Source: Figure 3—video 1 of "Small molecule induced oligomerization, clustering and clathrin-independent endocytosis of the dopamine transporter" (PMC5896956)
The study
The authors treat cultured cells with AIM-100, a cell-permeable small molecule known as an inhibitor of the kinase Ack1, and use microscopy and biochemistry to test what it does to the dopamine transporter (DAT), a plasma membrane protein that clears dopamine from synapses.

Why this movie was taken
To follow the transporter at the cell surface in living cells during drug treatment. Porcine aortic endothelial (PAE) cells stably express DAT tagged with yellow fluorescent protein and an extracellular HA epitope (YFP-HA-DAT). Single greyscale panel; brightness reports YFP-HA-DAT. Imaging is total internal reflection fluorescence microscopy (100x objective, 488 nm laser, 37°C), which shows mainly the basal cell surface, only a small part of the cell's total transporter. AIM-100 (20 µM) is added at time point 0, during continuous acquisition. One image every 2 min, 120 min in total; many file frames are repeats. No clock or scale bar is visible in the first and last frames; whether any frame precedes drug addition is unsure.

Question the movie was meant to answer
Does the distribution of YFP-HA-DAT at the basal cell surface change over time with AIM-100, and if so how, when and where?

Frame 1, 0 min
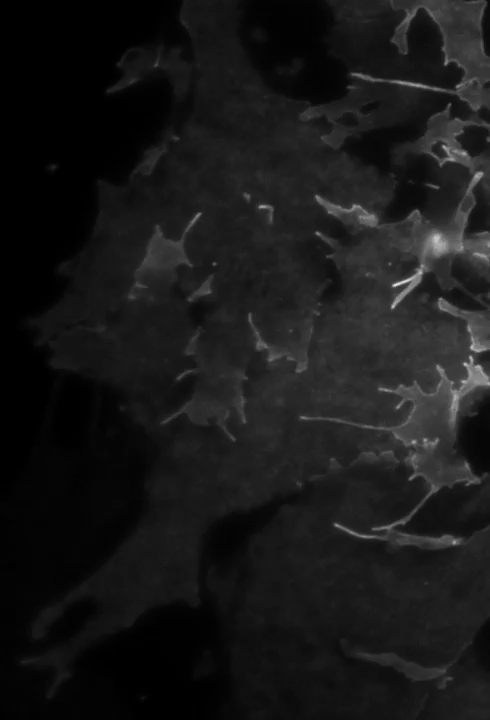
The dopamine transporter (DAT) is a twelve-pass membrane protein that uses the sodium gradient to carry dopamine into cells. Its clearance capacity depends on how many transporters sit at the surface, and on where they sit. In other work, DAT diffuses laterally, concentrates in filopodia and curved membrane, and is internalised partly through clathrin-coated pits. Ack1, the kinase inhibited by AIM-100, has been linked to holding back DAT endocytosis. PAE cells have no dopaminergic machinery, so they isolate the transporter's own behaviour and general trafficking. AIM-100 could therefore drive YFP-HA-DAT into pits and endosomes, cluster it within the membrane, or leave it unchanged.

At this first time point, the transporter looks dispersed. Broad, well-spread cells carry a dim, nearly even YFP-HA-DAT signal across their basal membranes, with very few discrete puncta, so most of the adherent pool is probably mobile and unclustered. Thin protrusions and the ragged edges of small lamellar patches, some apparently extended by neighbouring cells, are brighter. That fits DAT's preference for curved membrane, although folded or overlapping membranes and closer contact with the glass would also raise the signal. The cells differ in brightness, probably through expression or adhesion. No drug response can yet be judged.

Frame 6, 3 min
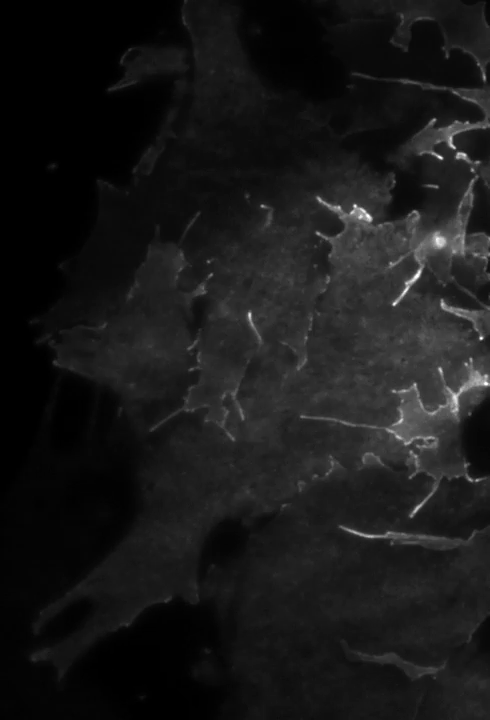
The cells' thin margins are remodelling within minutes, while most YFP-HA-DAT stays dispersed. Several lamellar patches change shape: the perforated sheet at the upper edge of the central cell merges and reshapes its holes, a neighbouring flap condenses into a small, intensely bright fold, and two diverging protrusions merge into a single process. Actin-driven ruffling and retraction could do this by crowding membrane without adding transporter.

By 3 min the sheet is very faint, but its outline and main hole are still there, and the upper cell body beside it falls to about half its brightness while the central area brightens. A shift of focus or illumination across the upper cells explains that better than retraction or loss of transporter.

Transporter signal also becomes more edge-weighted, with margins sharper and slightly beaded against the patch interiors. That could be early DAT enrichment in curved membrane, or simply edge folding. The flat basal membrane is only faintly granular, with no widespread puncta, so neither clustering nor endocytosis is established, and the remodelling cannot yet be pinned on AIM-100.

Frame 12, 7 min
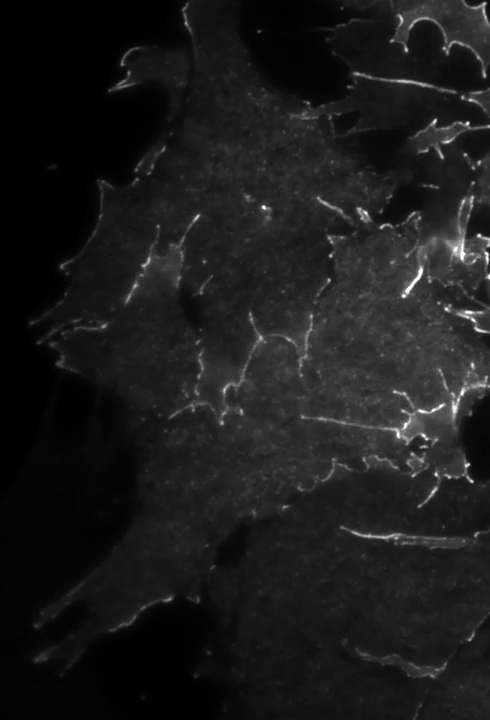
YFP-HA-DAT is now leaving its dispersed state: it gathers along cell margins and into small puncta across the flat basal membrane. The margins lead, already sharper at 5 min. By 7 min they are bright, beaded lines, and fine puncta dot the large central cell and, more weakly, its neighbours. Edges that barely move also brighten, including the outer left margin and the scalloped border of the upper right cell, while several lamellar patch interiors dim. This makes lateral redistribution more likely than the folding considered earlier, although sharper focus could exaggerate it.

Mobile transporters are probably being trapped where membrane curves, or associating with one another, as AIM-100 begins to act. The puncta could be surface clusters, clathrin-coated pits or early endosomes; without a clathrin marker these cannot be separated, so internalisation is unproven. Remodelling continues alongside: a concave edge now bridges two central processes, and the bright fold has thinned.

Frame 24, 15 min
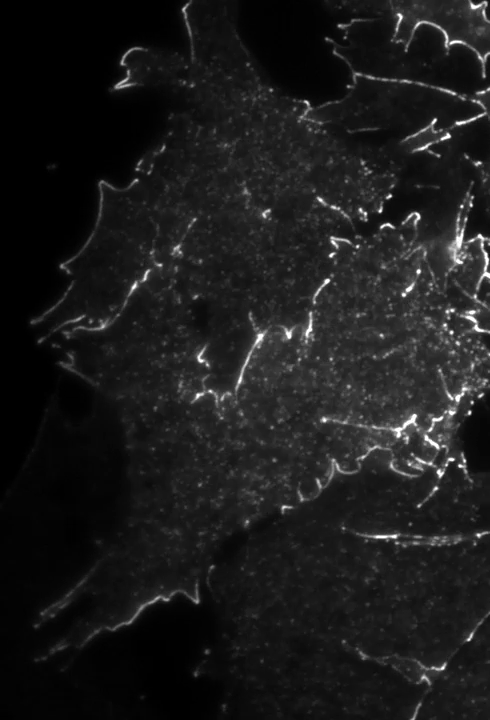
YFP-HA-DAT is condensing from a dispersed pool into discrete assemblies throughout the basal membrane. Puncta multiply and brighten steadily from 10 min, appearing in all the well-labelled cells and more faintly in the lower right one. Meanwhile the haze between them dims, and several lamellar patches empty until little more than their bright outlines remain. Bleaching could lower the haze but not brighten puncta, and a focus shift would not readily give such a progressive change, so transporters are probably being drawn from the diffuse pool into clusters and curved edges.

The right central cell leads: after 11 min, larger, brighter puncta collect near its right-hand margin. These could be coalescing surface clusters, filled clathrin-coated pits or the first endosomes. Falling haze would also fit some internalisation, but this movie cannot show that the puncta have left the surface.

Margins keep remodelling: the long thin process shortens from its tip, and the concave edge buckles into a bright cusp.

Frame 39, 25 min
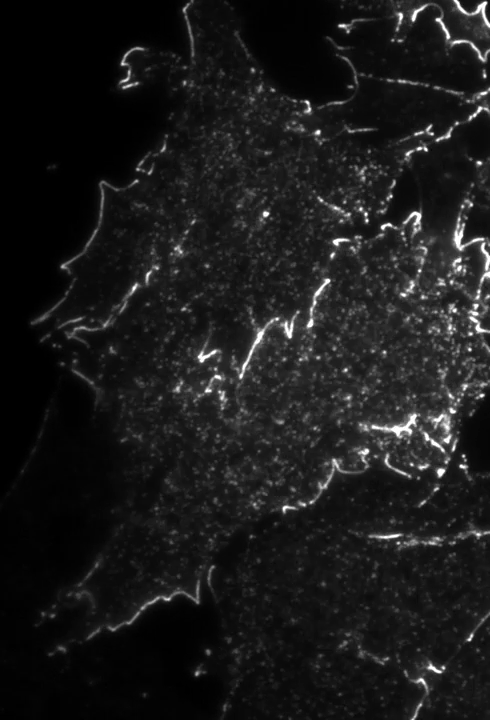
YFP-HA-DAT continues to condense, and its assemblies are now maturing as well as multiplying. Puncta brighten gradually from 17 min and stand out against darker membrane by 24–25 min, now clearly including the dim lower right cell. The right central cell still leads, with its largest puncta crowding the right-hand margin. Growing clusters fed by the diffuse pool explain this best, through transporter self-association or capture in coated pits; puncta merging or endosomes gathering near the basal membrane could contribute.

Some curved edges are now giving way. The long margin in the upper right cell turns from a continuous line into a row of beads, the lower right cell's thin edge breaks into puncta, and the lower left processes fragment. Edges may therefore be temporary stores whose transporters cluster in place, although retraction could look similar. Other margins stay bright and continuous, so this is selective. The thin process in the right central cell keeps shortening toward its base. Internalisation remains plausible but unproven.

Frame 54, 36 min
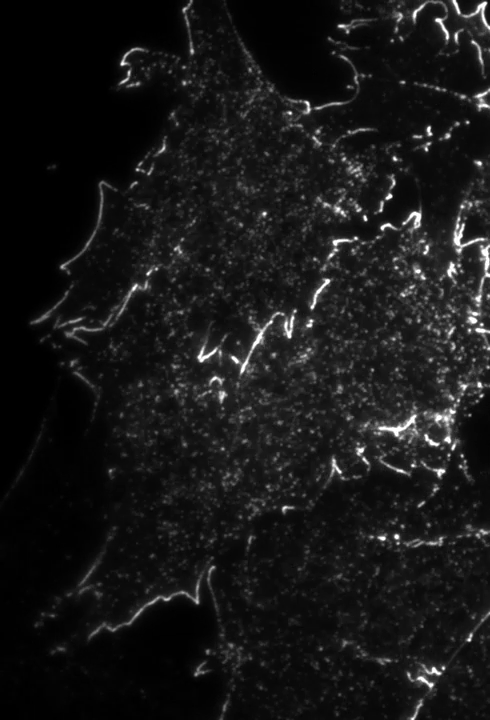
YFP-HA-DAT remains clustered, but the system has changed phase: the diffuse pool keeps emptying while the puncta no longer gain. Puncta cover every well-labelled cell and their signal is nearly constant from 25 to 36 min, whereas the membrane between them loses roughly a fifth of its signal, and the whole basal signal falls by about a tenth after holding nearly steady before this. Transfer into visible clusters can therefore no longer account for the loss. Transporters may be leaving the illuminated layer, by internalisation or by moving to higher membrane. Bleaching probably adds, but an even exposure should not start removing signal only now; a focus or adhesion change cannot be excluded.

Edges diverge. The upper right cell's beaded margin separates into isolated spots, its long thin process develops gaps, and part of the right central cell's lower border loses its line. Elsewhere, the left central cell's upper right flank and the lower right cell's left border gain thin, continuous lines. Transporters therefore seem to occupy edges as these form or curl, then cluster or disperse as they flatten or retract, although changing contact with the glass could mimic both.

One especially large, bright punctum in the left central cell shrinks, losing about 40% of its signal, but stays in place. It has shed transporter or its membrane has rearranged; it has not vanished from the surface.

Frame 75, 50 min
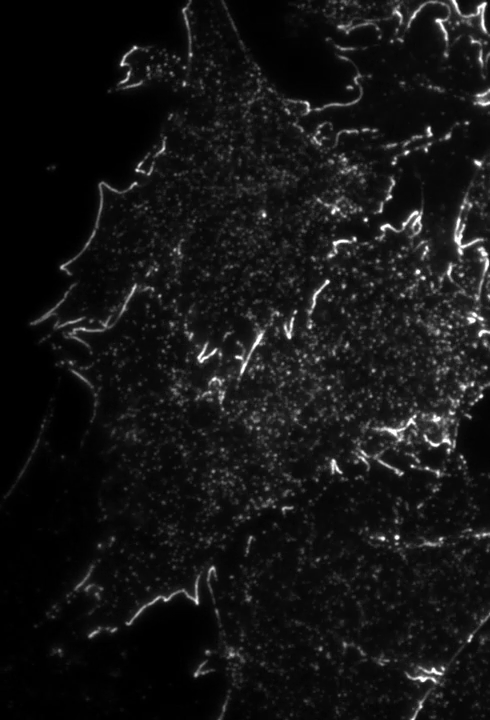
The clustered pattern of YFP-HA-DAT has reached a plateau, but the basal pool has not: the haze between puncta falls by a further quarter or so, and total basal signal by about 12%, with the fastest loss before about 42 min and only slow loss by 48–50 min. Puncta still cover every well-labelled cell and hold nearly constant signal. The remaining diffuse transporter is therefore disappearing from view without enlarging the clusters. Internalisation, movement to membrane above the illuminated layer and bleaching could each contribute; a loss that speeds up and then slows is not what steady bleaching alone would give, but none is proven.

One bright punctum in the left central cell holds its place throughout, as does a bright pair in the lower right cell. In other cells clathrin-coated pits last about a minute and plaques several minutes (PMC2731173), so these look more like anchored clusters, unusually durable plaques or repeatedly used sites than single pits or roaming endosomes. Most smaller puncta cannot be followed at this interval.

Edges still exchange transporter locally. The upper right cell's beaded process largely fades, the central concave edge shortens to a straight segment and the lower left margin breaks, whereas a curved segment on the left flank lengthens. Retraction, local clustering or altered contact with the glass could explain this.

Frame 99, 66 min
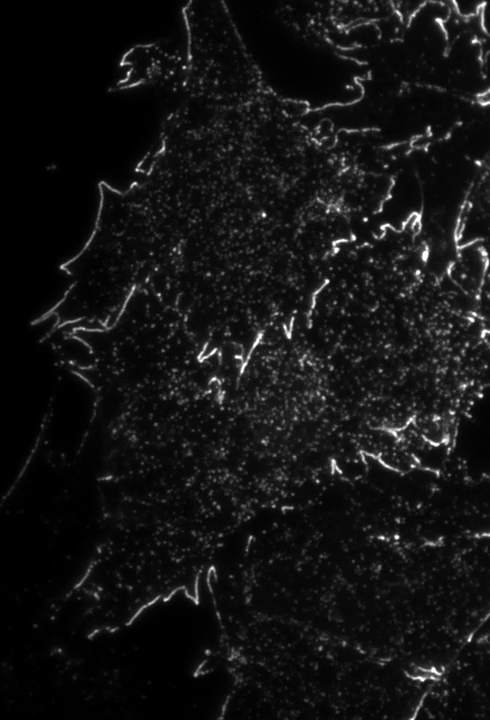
YFP-HA-DAT stays clustered, and the remaining pool is becoming uneven within cells. A rounded patch of fine puncta near the boundary between the central cells keeps an almost constant signal, while the right central cell's membrane beside it continues to dim, so the patch stands out more because its surroundings lose transporter than because puncta gather there. It could mark membrane that retains transporter, endosomes just above the membrane balancing the loss, or simply closer contact with the glass. Larger puncta still crowd that cell's right-hand margin.

Membrane is also still advancing. From about 50 min a sheet carrying YFP-HA-DAT puncta appears in the cell-free gap beside the upper right cell, faint at first and then well defined, probably as a neighbouring cell spreads or settles onto the glass. Protrusion has therefore not stopped, and newly visible membrane already holds transporter as puncta.

Long-lived sites persist in the left central and lower right cells. Edges turn over locally: a bright fold condenses at the right central cell's upper border by 58 min, the concave margin above buckles and breaks, and a small arch forms beside the central processes. Edge-held transporter therefore follows continuing membrane remodelling even though bulk clustering has slowed.

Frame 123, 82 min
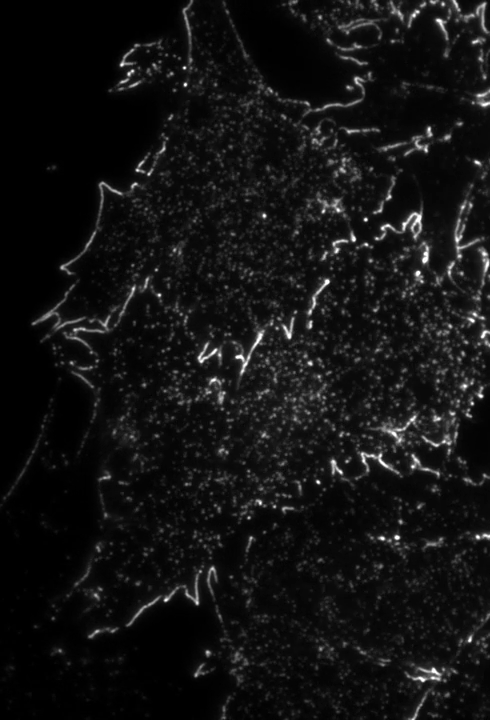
YFP-HA-DAT holds its clustered plateau, with only slow loss and limited coarsening. Total basal signal falls by a few per cent, much less than in the half hour after 25 min. Puncta stand out better mainly because the membrane between them is still darkening; in the left and lower parts of the central cells the puncta themselves brighten modestly, as if they are still gaining transporter or merging, but at the right they do not. The rounded patch between the central cells persists and resolves into more distinct puncta, one of which is clearly bright by about 74 min and stays put. Its persistence makes a passing fluctuation unlikely, but surface clusters and endosomes lying close above the membrane remain indistinguishable.

The bright sites in the left central and lower right cells hold position, again favouring anchored assemblies over short-lived pits. Most edges are also stable: the arch beside the central processes and the small loop in the upper right cell persist, and the faint line on the lower left flank brightens. Edges can therefore still recruit or retain transporter, even with little diffuse signal left. Net internalisation remains unproven.

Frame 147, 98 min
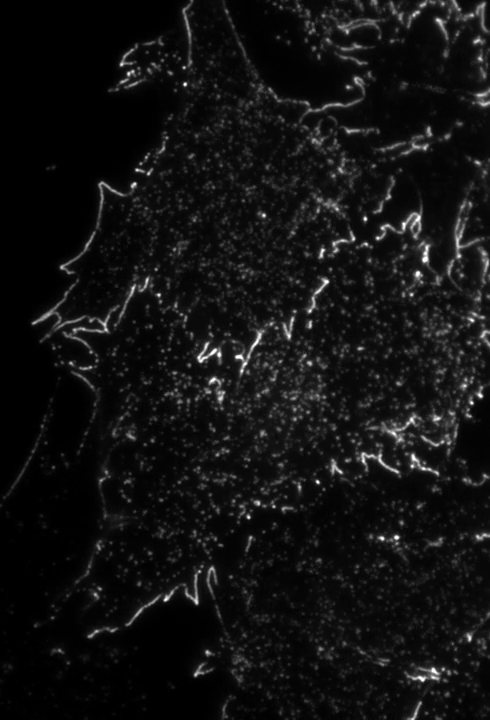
YFP-HA-DAT stays in its clustered plateau, with the remaining changes local. No diffuse haze returns, so the transporters show no sign of dispersing while AIM-100 presumably remains present.

Within the right central cell, a second loose group of fine puncta emerges from about 90 min, just inside its right-hand margin, and persists. The older patch at the boundary between the central cells also remains. Clusters may be gathering there, or endosomes may lie close above the membrane; changed contact with the glass could again explain it. The bright punctum that appeared in the older patch fades gradually, so that site was less durable than it looked, whereas the one in the left central cell holds its position.

Edge-held transporter still turns over: the lower right cell's diagonal line breaks into short pieces and a small loop on the upper left margin becomes beads, while the lower left flank gains a longer curved line. This fits local membrane curling and flattening. Net internalisation remains unproven.

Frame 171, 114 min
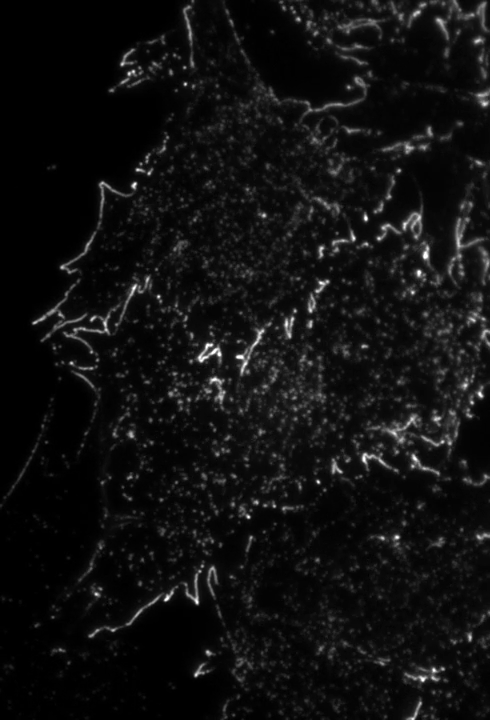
YFP-HA-DAT remains clustered, with little net redistribution. Puncta still cover all the central cells, no diffuse pool returns, and both groups of fine puncta in the right central cell persist. Total basal signal slips by a further 8% or so, so the assemblies are largely stable but not perfectly maintained in view.

Over the second half of the interval, puncta in the left and right central cells grow fainter and softer, including the long-lived bright punctum in the left central cell, which is clearly weaker by 114 min; those toward the lower cells soften but lose little brightness. Transporters might be leaving these sites for the interior, but puncta soften across the field and the cell edges soften with them, so a gradual focus change or the basal membrane lifting is simpler. This is not evidence of endocytosis.

Edge-held transporter keeps turning over locally. Along the border between the central cells, a short line opens into a narrow loop and a V-shaped fold splits into two strands, while the small arch beside them fades and the left flank line weakens. Membrane there is probably still folding and flattening.

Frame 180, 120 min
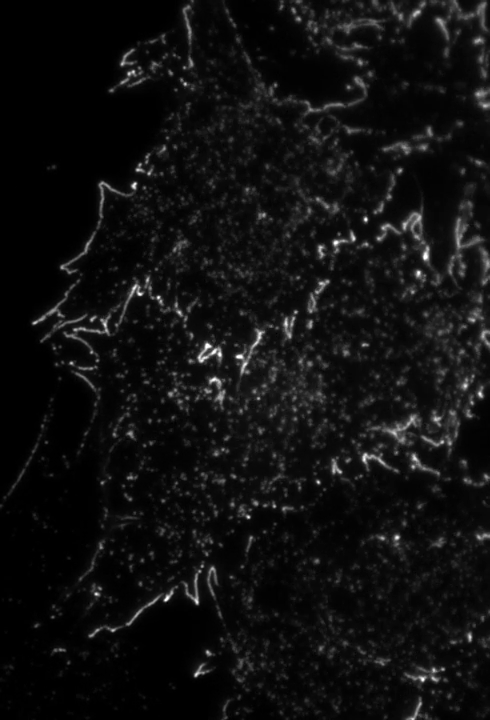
YFP-HA-DAT ends the two hours still clustered at the basal surface. Puncta remain across the central cells, dark membrane separates them, and no diffuse pool returns. Cluster growth therefore belonged mostly to the first half hour, draining of the diffuse pool mostly to the first 50 min, and limited coarsening and local exchange followed. Total basal signal now stands about 40% below its early peak, and most of that loss came from the diffuse pool. Some transporter may have been internalised, but bleaching and the late drop in focus also lower the figure: puncta soften further by 118–120 min and neighbouring edges blur with them, which focus or contact with the glass explains better than endocytosis.

Edge-held transporter still changes locally. A thin line at the border between the upper and right central cells fades back to its bright base by 118–120 min, probably through membrane retraction or flattening. At 120 min the row of beads along the cell boundary to the left of the central processes joins into a nearly continuous line, perhaps a newly curled edge, though one time point cannot show that it lasts.

The movie supports sustained clustering and edge enrichment during AIM-100 treatment. Without an untreated comparison or endocytic markers, it does not by itself establish drug causation or internalisation.

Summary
DAT sits in the plasma membrane and clears dopamine. Its capacity depends on how many transporters are at the surface and where they lie. At 0 min, YFP-HA-DAT was mostly dispersed across the basal membrane, with brighter thin protrusions and lamellar patches. By 5–7 min it was concentrating along cell margins, and fine puncta appeared across the flat membrane. From 10 to 25 min the puncta multiplied and brightened while the diffuse signal fell and the total basal signal barely changed, so mobile transporters were probably being trapped in clusters and at curved edges. From about 25 to 50 min the puncta held steady but the haze kept draining, and total basal signal fell by about a fifth, so transporter was then disappearing from view rather than joining visible clusters. Afterwards the system neared a plateau, with slow further loss, limited coarsening, some persistent puncta and local edge turnover. Beading of some margins suggests that edge-held transporter can cluster in place. The clustered state lasted to 120 min, when total basal signal was about 40% below its early peak; late softening of puncta and edges together probably reflects focus or contact with the glass. Surface clusters, coated pits and near-membrane endosomes could all contribute.

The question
Yes, the distribution changes. YFP-HA-DAT shifts from a nearly even pool to margins and puncta throughout the well-labelled basal membrane. Margins lead at 5–7 min, puncta follow and build mainly until about 25 min, the diffuse pool drains mainly until about 50 min, and the pattern persists to 120 min. Comparing 0 with 15 min shows the switch; 50, 82 and 120 min show that it lasts. The movie answers when and where clearly, but the drug's role only partly: there is no vehicle control or established pre-drug baseline. It does not show Ack1 dependence. In other work, AIM-100-like compounds that do not inhibit Ack1 also oligomerise YFP-HA-DAT in PAE cells and drive clathrin-independent endocytosis (PMC8010718), so a direct effect on DAT is a serious alternative to kinase inhibition, and coated pits need not be the route. The loss of basal signal after 25 min is compatible with internalisation, and its timing does not fit steady bleaching alone, but bleaching, focus and movement out of the illuminated layer prevent proof.

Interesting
1. Margins brighten before most puncta form, and some later bead. Curved membrane may capture transporter first and seed clusters. I am fairly confident of the order, less of the cause. Imaging DAT beside a general membrane dye, at seconds per frame and with curvature-insensitive DAT mutants, would separate capture from folding.

2. A few bright puncta hold position for an hour or more. They could be anchored clusters, clathrin plaques or repeatedly used sites. Persistence is clear for those few; their identity is unknown. Two-colour imaging with clathrin, photobleaching recovery and an acid quench of surface YFP could distinguish them.

3. Clustering and loss come in sequence: the diffuse pool first feeds puncta at nearly constant total signal, then drains for about 25 min while puncta stay constant. Clusters may become a steady stage, filled from the diffuse pool and emptied inward, which would fit clustering as a step toward endocytosis. Confidence in the timing is good, in the route low, since TIRF cannot see where the lost signal goes. Imaging the cell interior in parallel, with vehicle-treated cells at the same exposure and antibody uptake through the HA tag, would test it.

